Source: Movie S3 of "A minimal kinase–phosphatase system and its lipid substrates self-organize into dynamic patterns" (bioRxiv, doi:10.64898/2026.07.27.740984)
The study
The authors purify two Legionella pneumophila proteins, the phosphatidylinositol (PI) 3-kinase MavQ and the PI 3-phosphatase SidP, and film them on artificial membranes. There are no cells: a flat supported lipid bilayer lies on a coverslip under an open buffer chamber.

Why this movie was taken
It compares the complete mixture with mixtures lacking one component. Five panels, left to right, as labelled: MavQ/SidP/PI/ATP (complete), No MavQ, No SidP, No PI (with PS, phosphatidylserine, replacing PI to account for membrane charge), No ATP. Orange is fluorescence of MavQ at the membrane (25% of the MavQ is mEGFP-tagged); SidP and lipids are not shown. Standard conditions: 10 nM MavQ, 1 µM SidP, bilayer of 95% DOPC and 5% PI. Confocal time-lapse; where used, ATP was added just before imaging. The printed clock runs from 0 to 180 min, about 2 min per frame. Scale bar 50 µm.

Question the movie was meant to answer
How does MavQ fluorescence on the membrane behave over time in the complete mixture, and does leaving out any one component change it?

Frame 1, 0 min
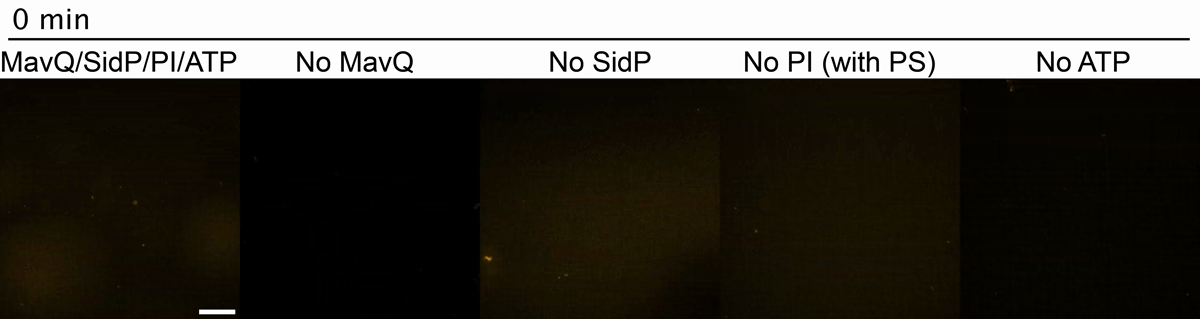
This system is a minimal lipid kinase-phosphatase cycle on a fluid membrane. MavQ uses ATP to phosphorylate PI, making PI3P, and SidP removes that phosphate to regenerate PI. In earlier work on this Legionella pair, MavQ bound its own product, and the two effectors self-organised on host membranes. Product binding would give positive feedback, with PI3P recruiting more kinase, while SidP opposes it. Omitting one component at a time tests whether MavQ's membrane behaviour needs the kinase substrate, the energy source and the phosphatase, or is just passive binding. PS replaces PI to separate the chemistry from the need for negative charge.

At time zero, very little MavQ is on any bilayer. The complete mixture is faint but already has two dim, diffuse patches, each tens of micrometres or more across. They could be the first sites of local kinase recruitment, but a single frame cannot rule out uneven illumination. Without SidP or PI, MavQ gives only a weak haze with no clear pattern, and without ATP it is nearly dark. The No MavQ panel contains no fluorescent protein, so its blackness sets the background. The scattered bright specks are probably protein aggregates or adhering lipid.

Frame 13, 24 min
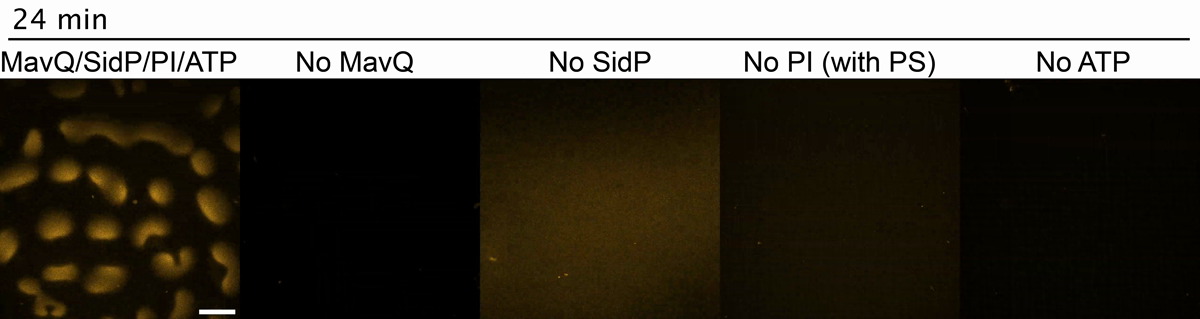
In the complete mixture, the kinase-phosphatase cycle has organised MavQ into a spreading pattern. The patches at time zero were gone by 2 min, when one different patch appeared, and that too had vanished by 4 min, so none was a stable recruitment site. At 6 min diffuse MavQ entered from one edge and became an expanding arc: diffuse MavQ, then a depleted arc, then a bright band. It advanced roughly 30-35 µm per minute at first, slowing to about 20 by 14 min. Behind it, bands gave way to separate domains about 30-50 µm across, filling the field by 20 min. The domains keep moving and changing shape, and some are brighter along one edge, so they are not static deposits.

MavQ's PI3P feedback probably drives local recruitment, while SidP, unseen here, probably erases PI3P. In a companion movie of this study SidP sits inside the MavQ domains rather than between them, so clearing probably starts within a domain. Local depletion of PI or MavQ could also contribute.

Without SidP, MavQ brightens smoothly without domains, about twofold by now, as expected if PI3P accumulates unopposed. MavQ stays faint without PI and nearly absent without ATP, so negative charge alone cannot substitute for the kinase reaction.

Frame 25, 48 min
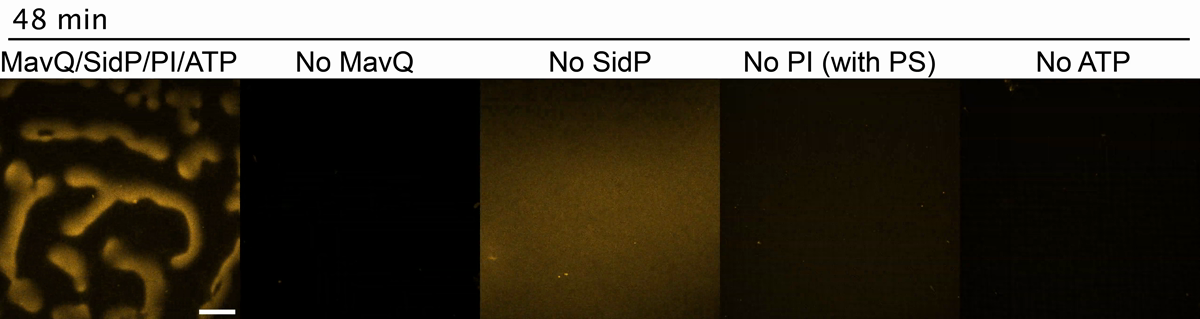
The kinase-phosphatase cycle is still turning over its pattern, and MavQ is shifting from separate domains to long, connected bands. Domains about 50 µm long at 24 min are mixed with curved ones by 32-36 min. Neighbours then appear to join, and by 48 min some bands reach about 200 µm while staying mostly 20-30 µm wide. A stable width suggests that recruitment and removal still limit each other across a band.

From 40 to 48 min, a long band shifted sideways at roughly 5 µm per minute past specks that stayed put, so the pattern moves, not the field. The same spot has been swept about every 11-13 min since 22 min. MavQ is probably being recruited at one edge and released at the other. Bands also notch, break and open a hole, perhaps where SidP locally wins. The lengthening could reflect slow MavQ build-up favouring the kinase, but neither lipid is shown.

Without SidP, MavQ brightens by nearly half over these 24 min yet stays without pattern, so SidP is what both limits and structures MavQ. The other controls are unchanged, so neither time nor negative charge alone produces the pattern.

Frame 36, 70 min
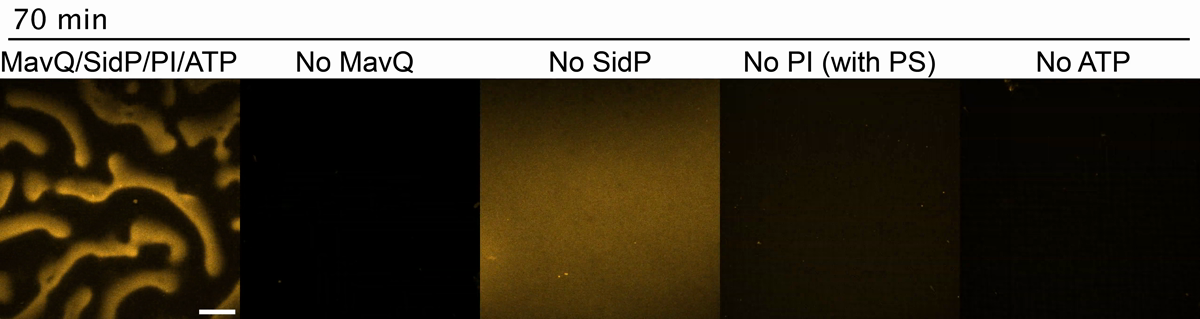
The kinase-phosphatase cycle keeps its MavQ bands travelling and reorganising rather than letting them widen. From about 58 to 68 min, a long arched band passes completely over a stationary speck at about 4 µm per minute, slightly slower than the earlier band. Its advancing side is diffuse and its trailing side sharper and brighter. MavQ therefore seems to accumulate gradually ahead and disappear abruptly behind, perhaps where accumulated PI3P lets SidP overtake the kinase, though neither is shown.

Joining and breaking both continue. A branch separates from a band by 52 min, and a small domain in that area persists until the arched band reaches it and fuses by 70 min. Band width barely changes, so the lengthening noted earlier is not a one-way trend.

Total membrane MavQ in the complete mixture rises by about a quarter, mostly as brighter bands, while MavQ without SidP rises by about a third and stays without pattern, so loading continues in both. MavQ accumulation alone does not make waves. The other controls are unchanged.

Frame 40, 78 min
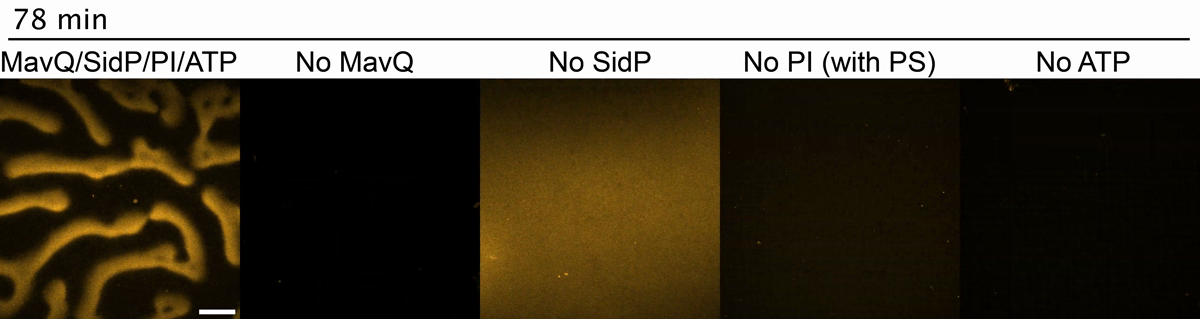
The kinase-phosphatase cycle is keeping MavQ waves moving at a steady pace while remodelling their connections. The arched band again advances about 4 µm per minute with its diffuse side leading, and its sharp trailing edge uncovers a speck that stays put. MavQ is therefore probably exchanging on and off the membrane ahead of and behind the band, rather than the band being carried along.

Joining and breaking go on together. A neighbouring fragment fuses with the arched band by 72 min, but the band's far arm is severed by 74 min. A small domain pinches off above it, shrinks, and is absorbed by 76 min. The scalloped trailing edge then straightens, and a stepped band below smooths but thins to a narrow neck. Lateral diffusion of MavQ and lipids may even out such irregularities, while SidP probably wins where a band is thin.

MavQ without SidP brightens by almost a tenth in eight minutes and stays without pattern, so unopposed loading shows no plateau. The other controls are unchanged.

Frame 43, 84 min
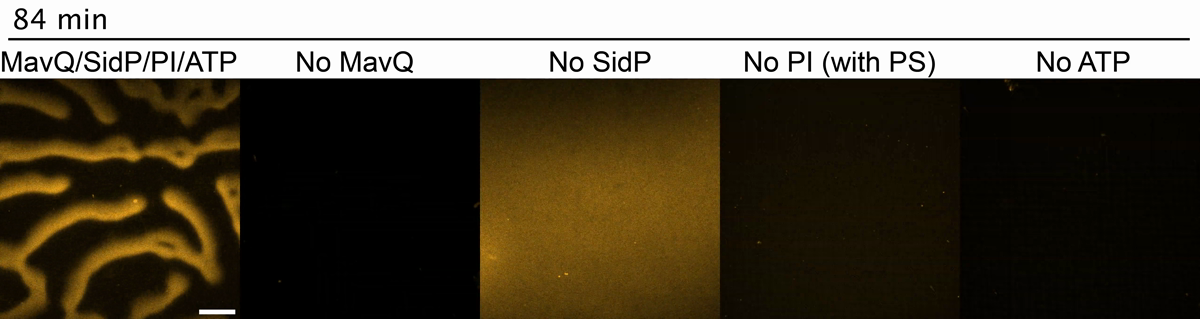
The kinase-phosphatase cycle is sending yet another MavQ wave over membrane that the previous one has cleared. At 78 min a fixed speck lies in the dark gap behind the arched band. By 82-84 min the diffuse leading side of the next band has covered it, moving at roughly 3.5-4 µm per minute. Earlier waves crossed this spot around 22, 34, 46 and 64 min, so the gap regains its ability to recruit MavQ after every wave, probably as SidP restores PI, though neither SidP nor lipid is shown. The spacing has stretched from about 12 to about 20 min.

The narrow neck seen at 78 min has broken by 80 min. Its blunt ends stay apart and the gap widens to roughly 25 µm, supporting the idea that removal wins where a band is thin. Meanwhile the arched band joins neighbours at both ends, spanning the field by 82 min, but a notch on its leading side deepens into a new neck by 84 min. A slit also opens inside the lower band, so MavQ can be lost locally within a band.

MavQ without SidP brightens further without any pattern, and the other controls are unchanged.

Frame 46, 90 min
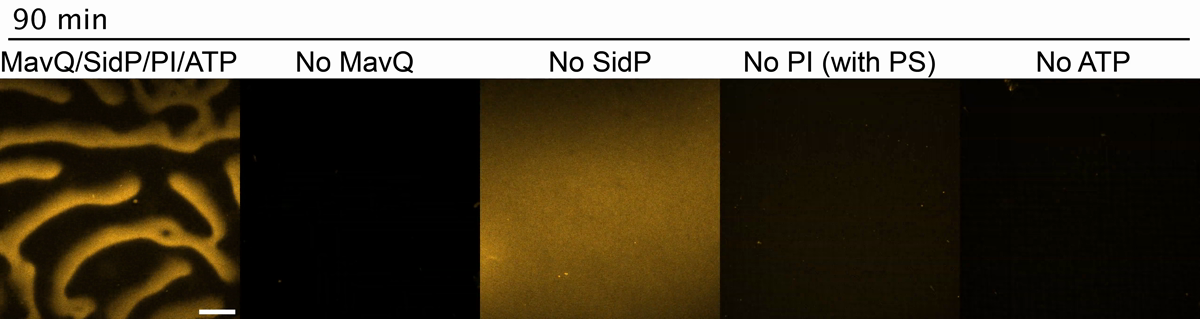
The kinase-phosphatase cycle continues to drive MavQ waves at about 3-4 µm per minute while repairing some defects and enlarging others. The middle band slides off one fixed speck by 90 min while its diffuse leading side covers another, again fitting MavQ exchange at both faces.

The neck in the arched band refills by 86 min, and its remaining notch smooths out by 90 min. This qualifies the earlier idea that removal wins wherever a band is thin: recruitment can bridge a neck while both sides still touch, probably helped by PI3P and MavQ diffusing in. Once ends have separated they recede, and the gap from the 80 min break grows to nearly 40 µm. The arched band's leading side also fuses with the network ahead of it.

In the lower band the slit widens, closes by 88 min, then a round hole opens nearby by 90 min, so MavQ loss inside bands is reversible, perhaps where SidP briefly dominates. MavQ without SidP remains uniform, and the other controls are unchanged.

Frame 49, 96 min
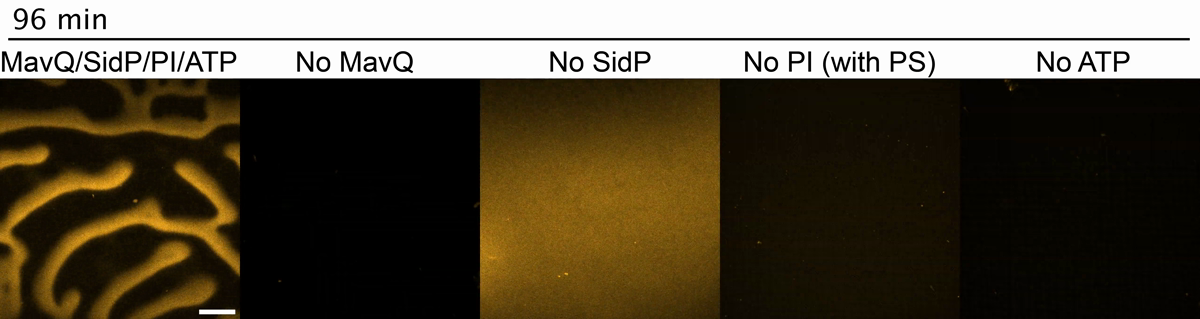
The kinase-phosphatase cycle again refills a hole inside a MavQ band, while broken ends keep retreating. The round hole seen at 90 min is shallow by 92 min and gone by 94 min. A blunt bump then sharpens on the band's leading side there by 96 min, so advance has become uneven. The MavQ and PI3P surrounding the hole probably feed recruitment inward.

The ends facing the 80 min break withdraw in opposite directions, widening the gap from about 40 to nearly 60 µm, which rules out drift of the whole pattern. In other excitable systems, free ends often curl into spirals when feedback is strong and retract when it is weak. These may retract because a tip has less neighbouring PI3P to sustain it.

The middle band's trailing edge still moves about 3 µm per minute, uncovering another fixed speck. The arched band, now merged with the network ahead, leaves a closed mesh opening and is broader at that junction. Its dimness there does not show less MavQ, because illumination falls off toward that edge even in the patternless mixture without SidP. That mixture keeps brightening evenly, and the other controls are unchanged.

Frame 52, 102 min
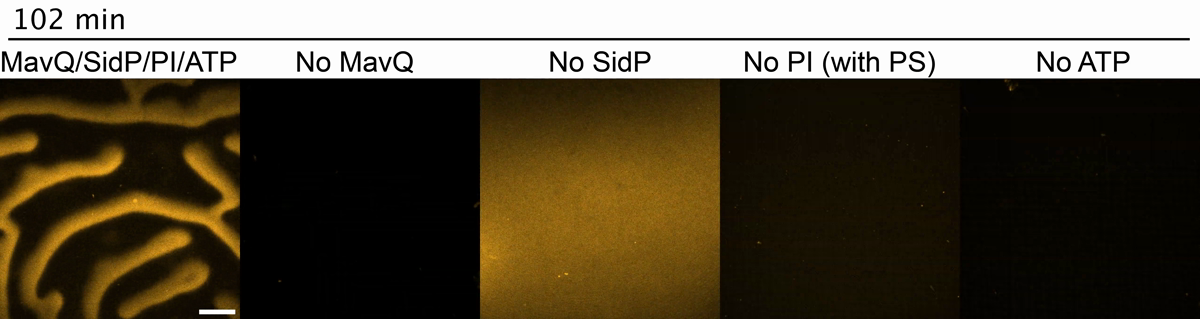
The kinase-phosphatase cycle is straightening the MavQ front, wearing down the bump that had sharpened by 96 min. The bump's tip advances only about 1.5 µm per minute, while the flank beside it moves at about 3.5 and catches up, leaving an arch that is only slightly pointed by 102 min. In other excitable systems outward-curved fronts slow because their activator spreads over more area. Here PI3P and MavQ probably dilute at the bump in the same way. The arch's diffuse leading side also covers a bright fixed speck, confirming continued travel.

The ends facing the 80 min break still withdraw at about 2 µm per minute each, widening the gap from about 60 to about 85 µm. They keep advancing with their bands and have not curled into spirals. However, a band nested inside the arch keeps its free end nearly in place lengthwise while moving forward about 3 µm per minute. My earlier statement that separated ends recede is therefore not general; local PI or MavQ supply may decide. MavQ without SidP brightens a little more, and the other controls are unchanged.

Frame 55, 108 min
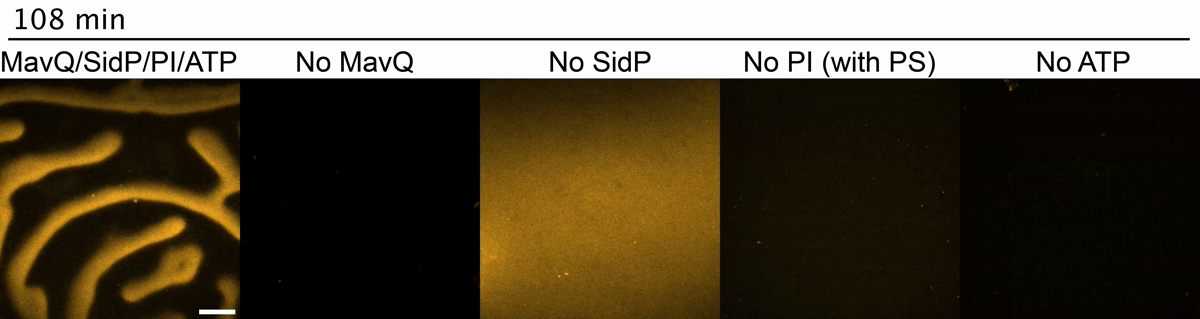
The kinase-phosphatase cycle keeps MavQ waves advancing while their free ends respond differently to their surroundings. The middle band still moves forward about 3 µm per minute, but its end at the 80 min break now barely shortens. The facing end also slows, and the gap widens by less than 10 µm in six minutes. A band end further ahead retreats at about 3 µm per minute. Tips probably hold or withdraw according to whether local PI and MavQ can offset SidP, so retreat is not a fixed property of an end. The hook at the arched band's lower end becomes a blunt lobe, so it has not started a spiral.

The arch's crest, slightly pointed at 102 min, is smooth by 108. Its sharp trailing edge reaches the bright fixed speck, moving faster than the leading side and thinning the crest from nearly 30 to about 25 µm. A dim hole opens in the innermost domain, probably another local MavQ loss. MavQ without SidP continues to brighten evenly, and the other controls are unchanged.

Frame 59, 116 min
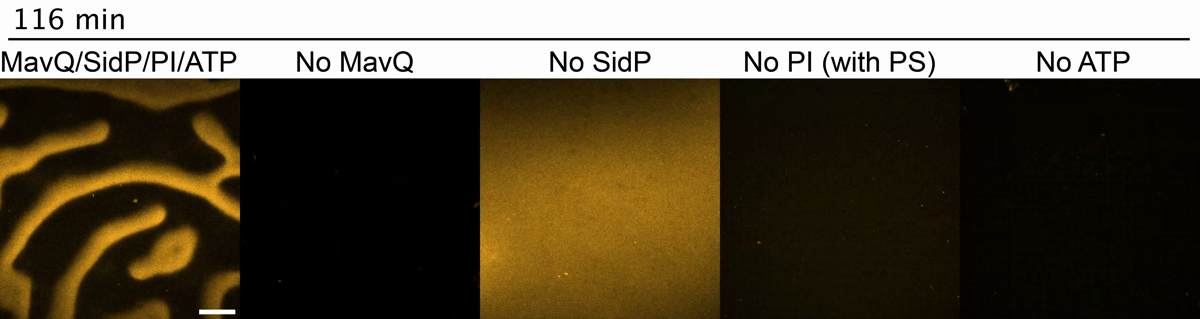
The kinase-phosphatase cycle restores the width of a thinned MavQ wave while wearing away the free ends of others. As its sharp trailing edge clears the bright fixed speck, the arched band's crest has narrowed to roughly 17 µm at half height, then it recovers to about 20 µm by 112-116 min. Removal slows behind while the front keeps advancing about 3 µm per minute, so recruitment and release regain balance. SidP may slow once less PI3P remains in a thin band, but neither is shown.

The middle band's end, nearly stable by 108 min, withdraws again, and the nested band's end, which had held its place lengthwise, now shortens by about 2 µm per minute. This supports the view that holding is temporary and depends on local supply. Neither end curls.

The innermost domain becomes more compact and keeps its dim centre. New MavQ domains enter behind it from outside the field, so more waves follow. MavQ without SidP brightens further, still without pattern, and the other controls are unchanged.

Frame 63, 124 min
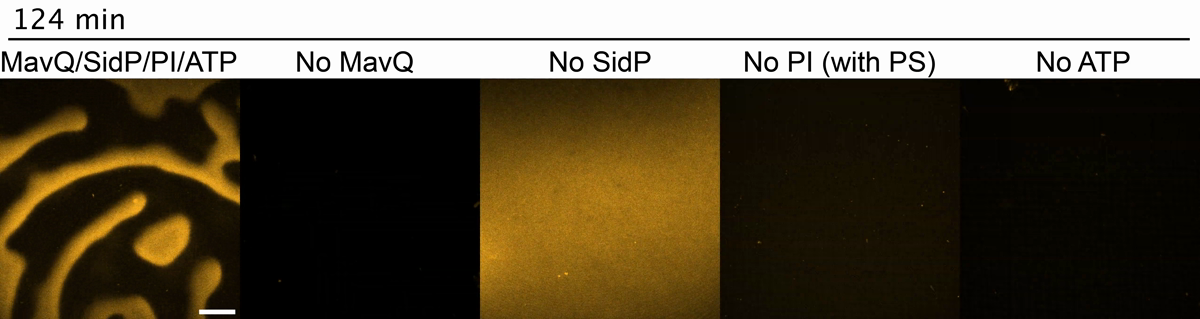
The kinase-phosphatase cycle has re-excited the same spot on the membrane, about 22 min after the previous wave. The arched MavQ band reached the bright fixed speck at about 98-100 min and cleared it by 110; the nested band's tip touches it at 120 and covers it by 122. The dark phase of about 10 min is not simply the time PI needs to recover, because before 45 min waves crossed this spot every 11-13 min with only about 6-8 min of darkness. It more likely reflects when the next band arrives, and bands are now slower and further apart.

The arch still travels almost 3 µm per minute, but its leading side grows two bumps while its trailing edge stays smooth. One faces the gap left by the middle band's retreating end, and a diffuse MavQ lobe on the band ahead extends backward toward it. Membrane there has gone longer without a wave, so it is probably easier to excite. The other bump lies behind intact band, so this cannot be the only cause.

The innermost domain loses its tail, refills its dim centre and rounds up, showing that MavQ loss there was reversible. MavQ without SidP keeps brightening evenly; the other controls are unchanged.

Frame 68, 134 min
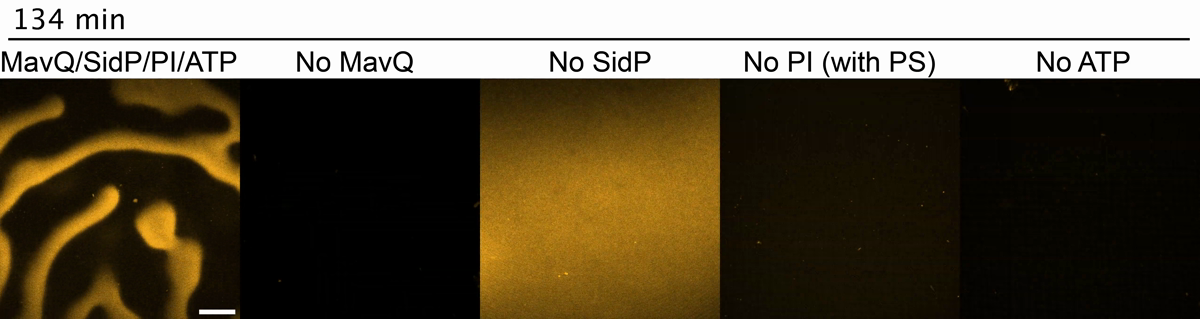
The kinase-phosphatase cycle gives the same membrane spot another MavQ pulse. The nested band covered the bright fixed speck by 122 min and exposes it at 128-130, a stay of roughly 6-8 min, against 8-10 for the arch before it. This pulse ends because the shortening tip withdraws past the speck, so it does not measure how long a whole band lasts. Stays here were only about 4-5 min before 70 min, so pulse length is not a fixed property of the MavQ-SidP kinetics but has grown as the waves slow. The nested tip still shortens by about 2 µm per minute while moving forward about 3. It thickens and bends slightly, but does not curl.

The arch's bump facing the gap flattens by about 130 min, and its front there advances only about 2 µm per minute. This weakens my idea that longer-rested membrane is easier to excite; smoothing by diffusion probably wins. The flank bump broadens but persists.

The innermost domain shrinks on one side and shifts forward, then the diffuse leading side of a new wave touches it at 134 min, where the two appear to fuse. Another new domain hollows behind its advancing point into two arms. MavQ without SidP still brightens evenly; the other controls are unchanged.

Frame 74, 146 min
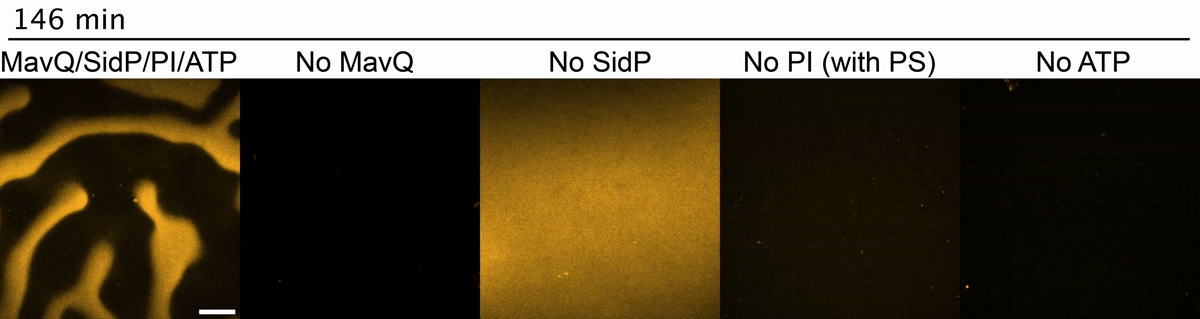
The kinase-phosphatase cycle remodels the innermost MavQ domain into an arm of the following wave, confirming the fusion suggested at 134 min. A bridge is clear by 138 min, but the domain's rear keeps eroding, cutting its width from nearly 60 to about 30 µm. SidP probably keeps clearing PI3P from the older rear, while fresh membrane sustains the diffuse tip, which advances about 2.5-3 µm per minute. The arm's flank brushes the bright fixed speck from 142-144 min, about 20 min after the nested band reached it, but the arm does not pass over it.

The nested band's tip covers a second speck at about 136 min and uncovers it by 144-146, a stay of about 8 min, like the arch's stay at that spot. The tip shortens at about 2.5-3 µm per minute, yet swells and flares on its leading side. Recruitment thus continues while the end retreats, without curling into a spiral. The two-armed domain stretches into a finger advancing about 3 µm per minute. Across the field most edges now move only about 2 µm per minute, half the pace of the first hour. MavQ without SidP still brightens evenly; the other controls are unchanged.

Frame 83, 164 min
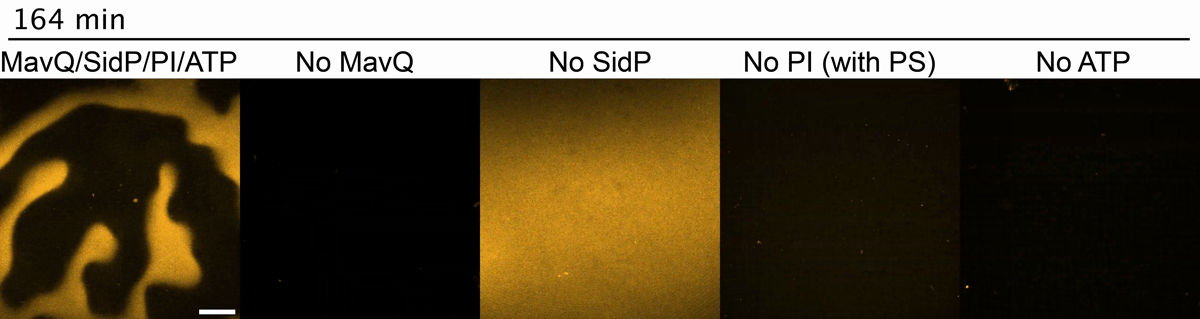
The kinase-phosphatase cycle clears MavQ from beside the bright fixed speck: the arm still touches it at 148-150 min and has left it by 154. MavQ there never reached half of a full wave's level, so this was a graze and says nothing about pulse length; the spot's last complete pulse was the nested band's.

The arm's tip first bends toward the facing nested band, but by 164 min it has straightened and withdrawn, so the hook did not become a spiral. From 152 min the gap between these ends widens from about 70 to over 120 µm, mostly through this arm; the nested tip retreats only about 1 µm per minute, much slower than before. Retreat therefore still depends on local conditions.

The finger stops lengthening after about 156 min. Its head swells while SidP probably clears PI3P beneath it, carving a hooked neck. Its tip may be entering membrane where PI has recovered less since the last wave.

The arched band fuses with MavQ ahead by 156 min, leaving a jagged trailing edge, perhaps because removal is uneven there. Most edges now move only about 1.5 µm per minute, so the cycle is slowing. MavQ without SidP still brightens evenly; the other controls are unchanged.

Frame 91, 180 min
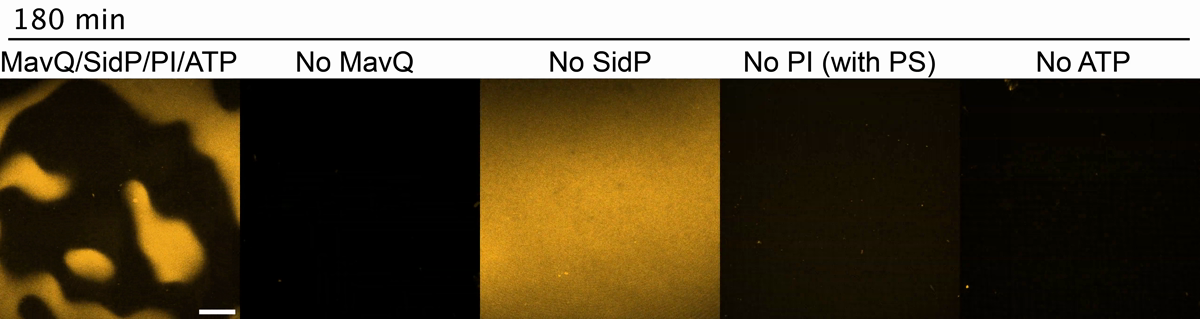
The kinase-phosphatase cycle is still moving and cutting MavQ bands at three hours, so the pattern has not stopped, but it has slowed. Most edges now move about 1.5 µm per minute, a third of their early pace, and the domains are fewer and thicker. One thick band loses its link to the network by 168 min. The finger's neck then thins and breaks by 178-180 min, leaving an oval domain whose head has moved about 2 µm per minute with its diffuse side leading. SidP probably wins in such narrow links.

The detached band advances about 2 µm per minute and reaches the bright fixed speck near 174 min. The spot has been dark for about 20 min since the arm's graze, and has had no full wave since about 128, against a wave every 11-13 min early on. Later pulses thus depend on when a band arrives, not on a fixed recovery time.

The facing band's end withdraws until about 170 min, then bends and grows back into cleared membrane. This is the clearest hook yet, but the movie ends before any spiral forms.

MavQ without SidP is about seven times as bright as at the start and still rising, without pattern; it remains faint without PI and nearly absent without ATP. Sustained waves therefore need the whole cycle.

